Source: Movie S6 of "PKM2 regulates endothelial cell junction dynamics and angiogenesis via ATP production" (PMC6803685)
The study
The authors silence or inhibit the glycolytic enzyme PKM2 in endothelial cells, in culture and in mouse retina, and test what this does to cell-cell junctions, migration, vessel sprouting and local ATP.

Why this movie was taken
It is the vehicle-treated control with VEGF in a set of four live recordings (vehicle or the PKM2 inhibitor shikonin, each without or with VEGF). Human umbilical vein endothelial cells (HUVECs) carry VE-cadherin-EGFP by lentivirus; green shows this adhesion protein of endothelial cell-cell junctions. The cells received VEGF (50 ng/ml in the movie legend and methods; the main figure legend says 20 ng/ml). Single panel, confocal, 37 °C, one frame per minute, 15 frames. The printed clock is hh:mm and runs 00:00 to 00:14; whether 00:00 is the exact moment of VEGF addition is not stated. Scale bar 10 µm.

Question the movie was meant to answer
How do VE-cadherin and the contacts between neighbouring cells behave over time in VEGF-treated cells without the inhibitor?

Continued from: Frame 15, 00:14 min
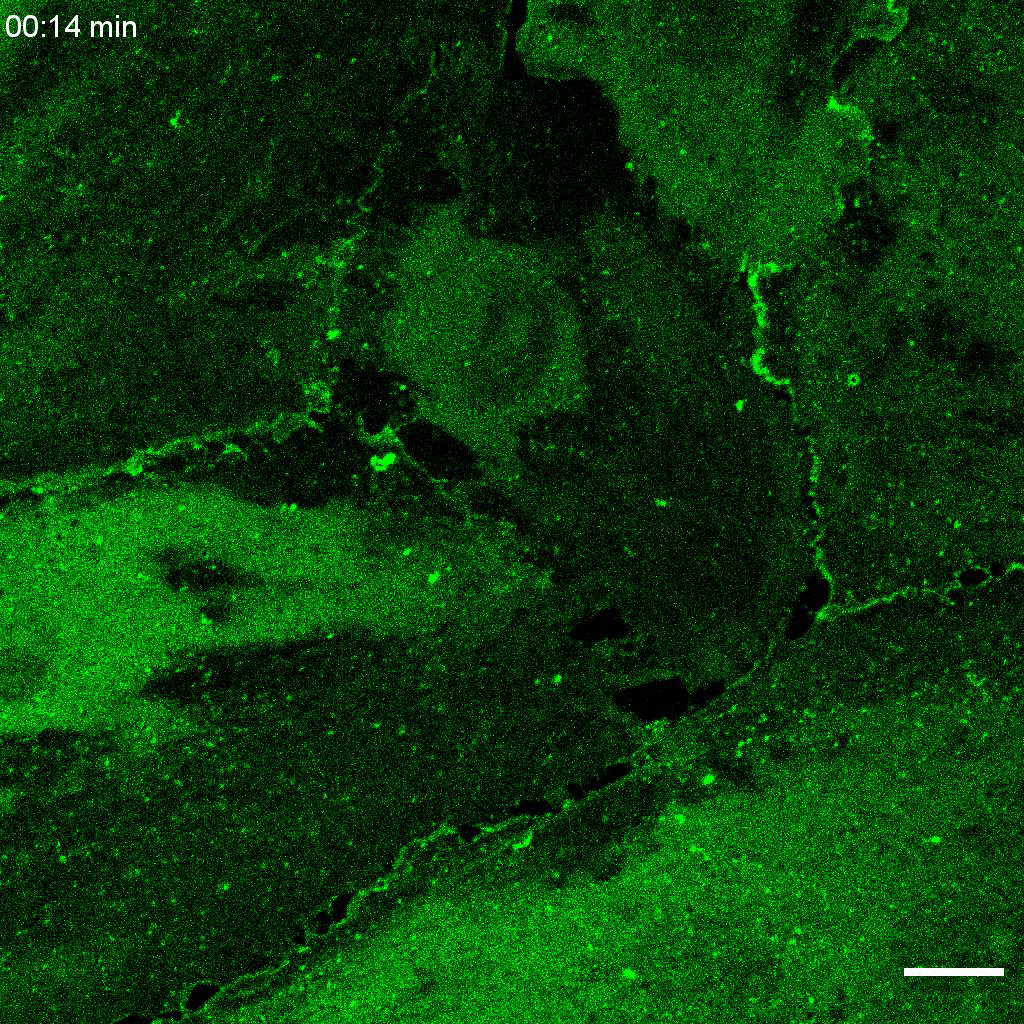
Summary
VE-cadherin joins neighbouring endothelial cells and links through catenins to actin, so each contact depends on cadherin supply, membrane protrusion and actomyosin tension. Here the contacts remodelled within minutes while the sheet stayed attached. From 0 to 4 min, the contact running to the central meeting point faded, and gaps then opened along it. They grew and merged, one reaching about 5 µm by 10 min and the other, with a slit, about 10 µm at 12 min; both were still open at 14 min, after a bridge divided the longer one. A third opening, at the right-hand corner, formed from small gaps that merged by 9 min and was about 7 µm long at 14 min. Other contacts recovered. The fragments above the brightest cell had become a continuous, though double-stranded, junction by 14 min. The tapered upper cell advanced over its right-hand neighbour and covered gaps there, with VE-cadherin massing on its edge at 8 min, dispersing by 10 min and massing again briefly at 13 min. Along the lower border, holes closed and reopened. Endocytosis and recycling probably contribute, but no vesicle could be followed leaving or reaching a junction.

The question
In these VEGF-treated cells without inhibitor, VE-cadherin is continually redistributed, and neighbouring contacts open, reseal and reorganise independently. The movie answers this clearly as a description. The vehicle recording (Movie S5) shows the same cells, apparently just before, and helps with VEGF's part: along the central contact, gaps there showed no rising trend (at most 6 µm²), whereas here they rose from almost none to about 35 µm², and the corner stayed essentially closed there but opened to about 11 µm² here. Not everything is new, because the left junction was already breaking up and some border gaps had opened in the vehicle recording. This is one field filmed in sequence, with a different focal plane and some fading of signal (about a quarter during this movie), so elapsed time or imaging could contribute. Mechanism is answered only partly: one-minute sampling prevents measuring internalisation, and tension and actin are unlabelled. VEGF has been reported to lower junctional myosin phosphorylation in HUVECs (PMC5738342), so weaker adhesion may matter as much as stronger pulling. PKM2 cannot be tested here; the shikonin recordings show other cells.

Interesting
1. The tapered cell's right side advances about 5 to 8 µm in 14 min, occupying places where gaps lay at 0 min. VE-cadherin plaques form in other HUVECs where actin-driven junctional lamellipodia overlap a neighbour (PMC5738342), and the cadherin rims at 8 and 13 min fit that. The advance is clear, the mechanism moderately likely. Image VE-cadherin with LifeAct in z-stacks, then inhibit Arp2/3.

2. The near margin of the rounded central cell body retreats about 7 µm while its far margin moves about 1 µm, so the body narrows, and the contact to its left follows by about 6 µm. The same margin had already retreated about 7 µm in the vehicle recording, so VEGF did not start it. The cell may be contracting or its left neighbour advancing; this slow shape change could also load the contacts that open. Mosaic membrane labels and traction imaging would separate these.

3. A ring about 1 µm wide in the right-hand cell stays within about 0.5 µm of its place throughout. It could be a tethered endosome holding VE-cadherin; its identity is uncertain. Test with surface antibody uptake, Rab5, Rab7 and Rab11 markers, and photobleaching.

